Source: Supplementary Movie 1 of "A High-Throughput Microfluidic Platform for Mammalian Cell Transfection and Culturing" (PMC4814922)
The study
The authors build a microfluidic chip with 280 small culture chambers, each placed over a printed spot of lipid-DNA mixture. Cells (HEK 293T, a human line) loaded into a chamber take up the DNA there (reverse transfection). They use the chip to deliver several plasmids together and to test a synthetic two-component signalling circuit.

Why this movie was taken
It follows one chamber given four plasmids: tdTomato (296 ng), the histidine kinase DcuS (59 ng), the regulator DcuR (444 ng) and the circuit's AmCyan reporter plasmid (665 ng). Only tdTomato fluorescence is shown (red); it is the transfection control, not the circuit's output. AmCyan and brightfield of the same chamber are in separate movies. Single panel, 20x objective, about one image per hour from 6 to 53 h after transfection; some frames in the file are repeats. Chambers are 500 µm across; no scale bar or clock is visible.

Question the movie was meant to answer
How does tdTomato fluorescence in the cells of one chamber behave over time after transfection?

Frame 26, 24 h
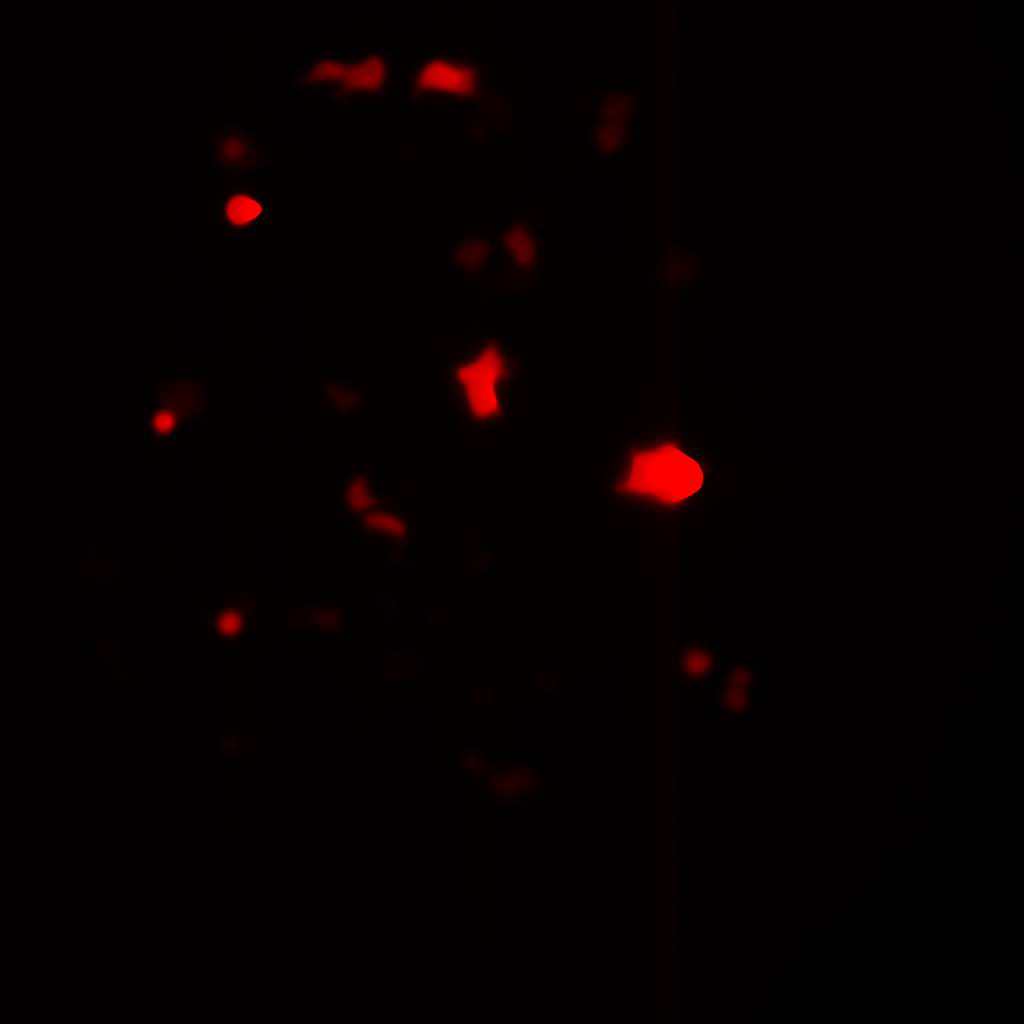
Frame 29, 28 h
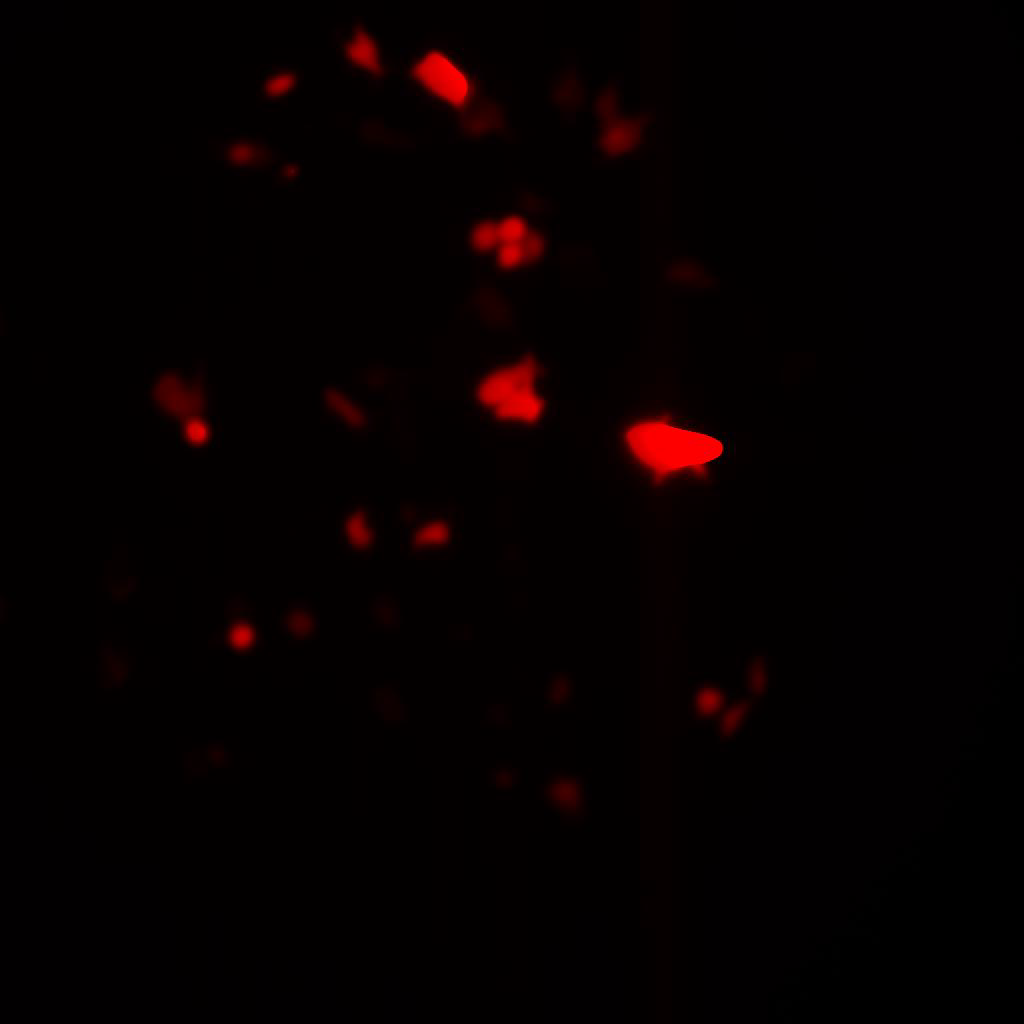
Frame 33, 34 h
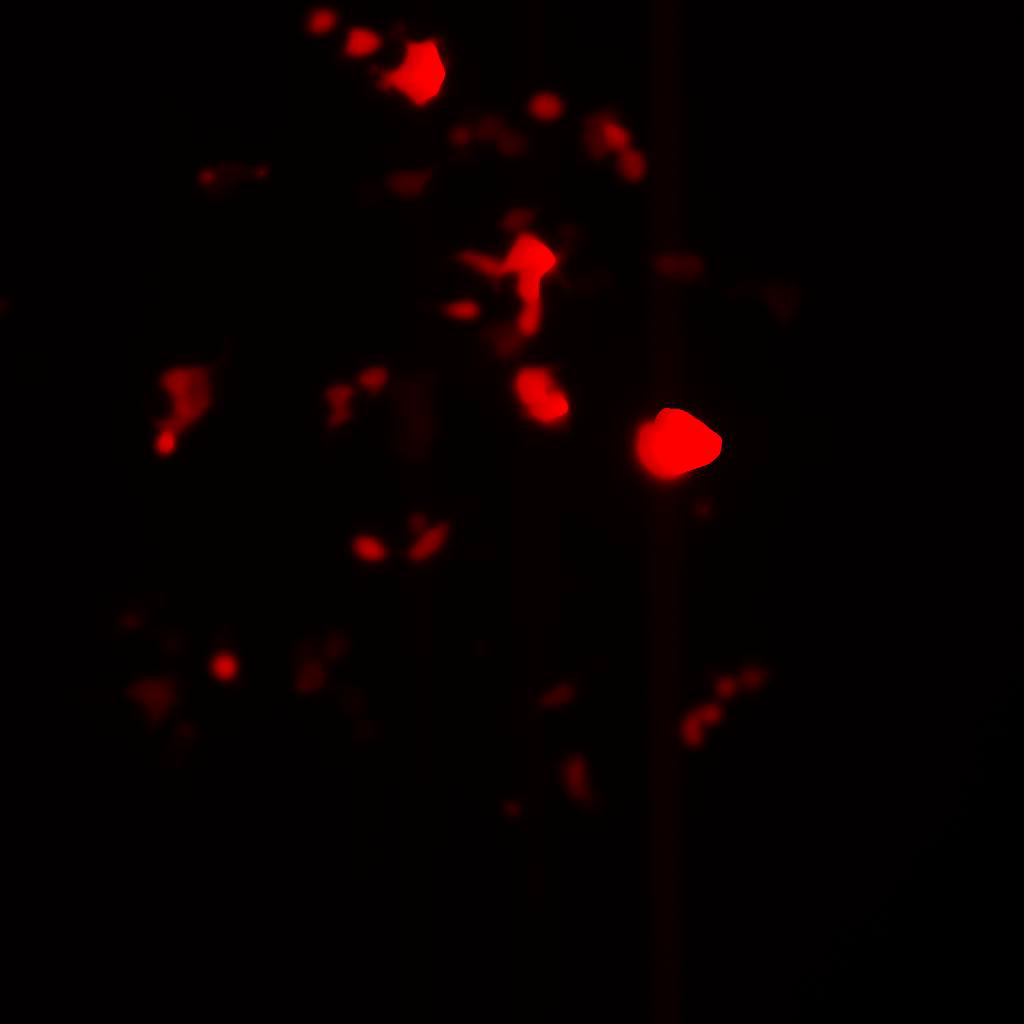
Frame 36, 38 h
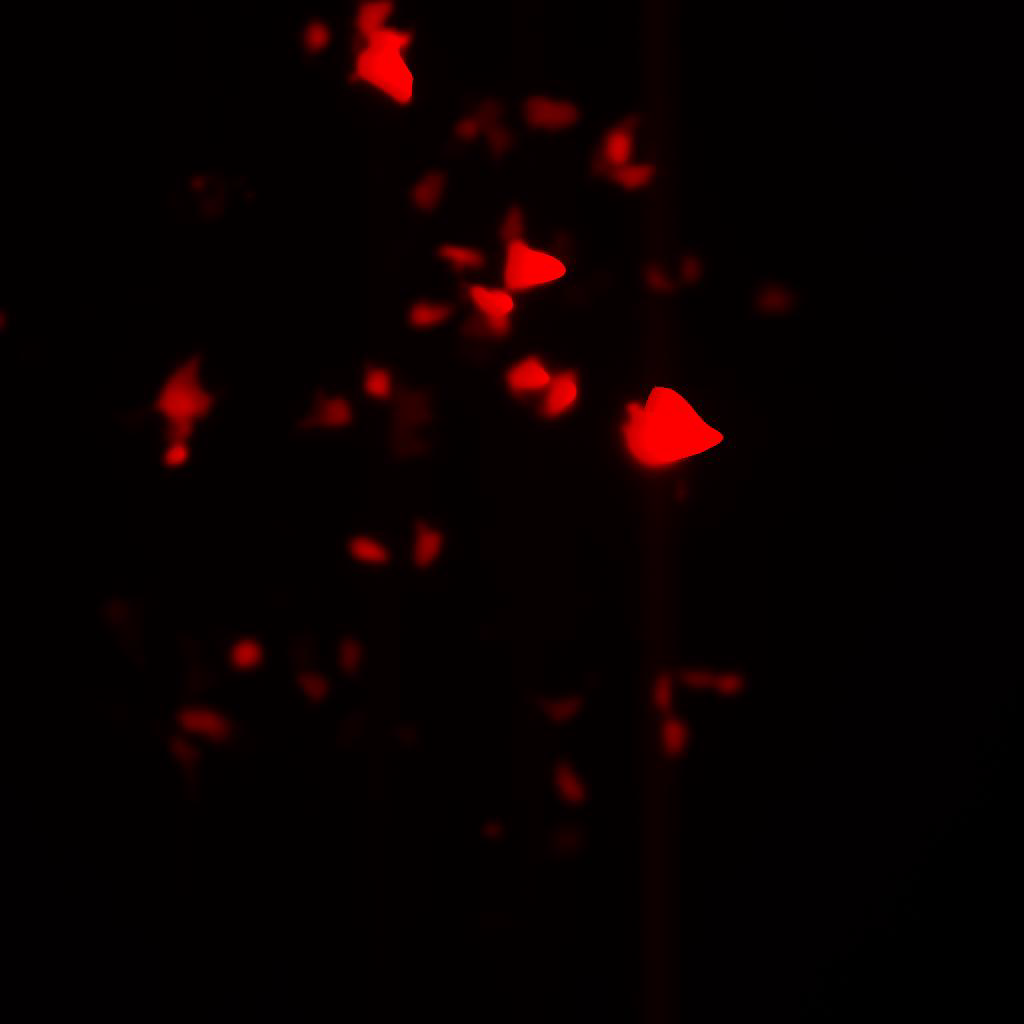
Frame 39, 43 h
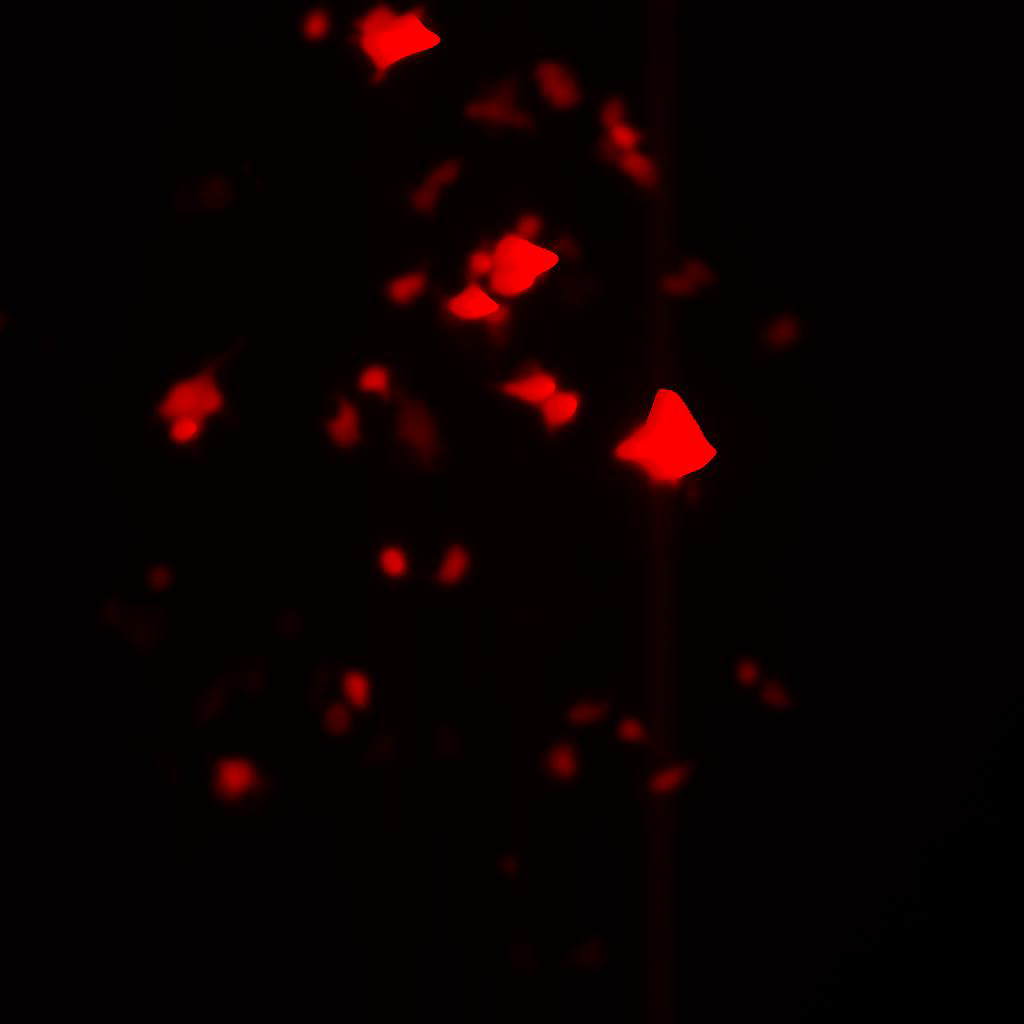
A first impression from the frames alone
Apparent sisters with matched tdTomato at 28 h are followed within a few frames by one dominant bright cell and much dimmer neighbours. Seen: the dim pair becomes a tight group of four compact bodies at 28 h, two of them matched in brightness. By 31-35 h one member is near or at the clipping limit, while the neighbours stay intermediate or dim. Known: division shares out existing soluble protein roughly equally, but transfected plasmid has no segregation machinery. Inference: if the two matched bodies are sisters, the later split could reflect unequal plasmid inheritance, or plasmid entering only one nucleus during mitosis. Equal inherited protein followed by unequal production rates would be a neat signature of this. Alternatives are that the bright body is both sisters overlapping, or one cell that became thicker.

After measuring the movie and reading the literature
Bright cell keeps both matched bodies; neighbours separate
In the one cluster examined, two matched red bodies looked like sister cells of which only one later became bright, but the second colour of the same chamber indicates that both ended up inside the bright patch, while the dimmer neighbours came from other cells.

What could not be tested comes first: one image per hour and no visible nuclei mean that bodies cannot be followed directly between frames 29 and 30, and only one cluster was analysed.

The first reader saw two matched red bodies, then one dominant bright cell with dim neighbours, and suggested sisters diverging through unequal plasmid inheritance. The pictures are as described; the family relation very probably is not.

Red alone cannot tell which body became which. The AmCyan movie of the same chamber helps, because cells here hold different mixtures of the two proteins. Before the cluster there are two cells: the left with cyan/red near 0.3, the right redder at 0.05-0.07. At frame 29 the left body still has 0.30, while 3 of 3 other bodies, including the matched pair, share 0.07-0.08, unchanged by 3 px misregistration. Bleed-through is excluded by the central cell, intensely red without cyan.

One frame later a single unclipped bright body carries 323k units of red, slightly more than the 280k summed over the three bodies. Unmixing gives a rising total across frames 28-31, though with wide ranges. 0 of 4 traced neighbours fits a sister left behind: two left ones have ratios of 0.195-0.31, the lower is cyan-free at 6 of 6 frames, and the upper has a fitting ratio but already existed at frame 28. So the stated refutation, that the bright body holds both matched bodies, is probably met (about 0.85).

Measurements against this: the left ratios dip at frame 30, probably by mixing at the border; the bright patch's ratio rises to 0.15-0.19 by frames 32-33, weakening the colour label; and watershed assigns more red to the left pair than the fits do.

Whether the bright patch is two abutting sisters or one cell that began a multi-way division and re-merged is undecided. Two cyan lobes at frame 32 favour the first; the later polygonal patch fits the second. Plasmid was never seen, so nothing here tests inheritance itself.

The paper plots only chamber averages. Mostly matched, occasionally one-sided daughters are known from PMC8776997, and re-fusing multi-daughter divisions from PMC3382600. The supplied hours also look shifted: with frame 1 at 6 h, sustained AmCyan starts at 12.3 h, as published, and this event falls near 35-40 h.

A nuclear marker imaged every 5-10 minutes would decide. Verdict: images real, divergence of sisters not supported, low interest.

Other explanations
(1) Unequal plasmid inheritance between the matched bodies. Predicts a sister left behind near ratio 0.08 with about 100k red. 0 of 4 traced neighbours fits: two left (0.195-0.31), lower (0.000-0.012), upper (0.07-0.09 but already present at frame 28 and dim) (red total of upper cell about 20k at frame 31). It would also need one body to go from 122k to 323k in an hour. About 0.07.
(2) Overlapping or abutting sisters form the bright patch: fits ratio and total; two cyan lobes at frame 32 favour it. About 0.45.
(3) Multipolar or failed division re-merging into one cell: fits three lobes of one ratio and the later polygonal patch; no nuclei seen, brightfield inconclusive. About 0.3.
(4) Temporary lobing of one rounded cell without division. About 0.14.
(5) Thickness, clipping or display artefact: frames 28-30 are unclipped and thickness alone does not explain two ratio families; later red totals are lower bounds. About 0.04.

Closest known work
Nearest: PMC8776997 (opened by keyword): plasmid enters HeLa nuclei at telophase; RFP comparable between two daughters in most cells, late signals often confined to one. Same question, with labelled plasmid and frequent imaging; our cluster offers no new example.
PMC3382600 (opened by keyword): multi-daughter HeLa divisions under 3-7 µm confinement, daughters sometimes re-fusing. Resembles the transient three-lobed body; our chip has 30 µm channels and hourly images.
PMC10559310 (opened by keyword): cytoplasmic plasmid foci partition asymmetrically; plasmid is not visible here.
PMC6721694 (opened by keyword): multipolar division, cytokinesis failure and fusion in heated cancer cells.
PMC4932973 (Wang et al. 2016; not available; known from citations): asymmetric partitioning of transfected DNA.
Left as new: nothing established; only the correction of this one cluster's lineage and of the time labels.

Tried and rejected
Repeated or spliced frames: none identical in red; larger jumps at 20-21 and 39-40 lie outside the window. Cyan rescaling between frames 27 and 28 (a very bright cyan object disappears): local cyan totals stay continuous (39.9k, 52.7k, 68.5k). Bleed-through: rejected by the central cell. Channel misregistration: rejected. Watershed ratios for the dim lower cell (0.04-0.07) were background-inflated; local background gives 0.000-0.012. Brightfield tracing: too crowded. Central cell as a positive control: two lobes stay matched at frames 34-37 (228k/265k to 246k/240k), but at frame 38 the split is 318k/197k, from fused outlines and clipping, and whether it truly divided is not proven. A lower-field pair was wrongly located and gave no control.

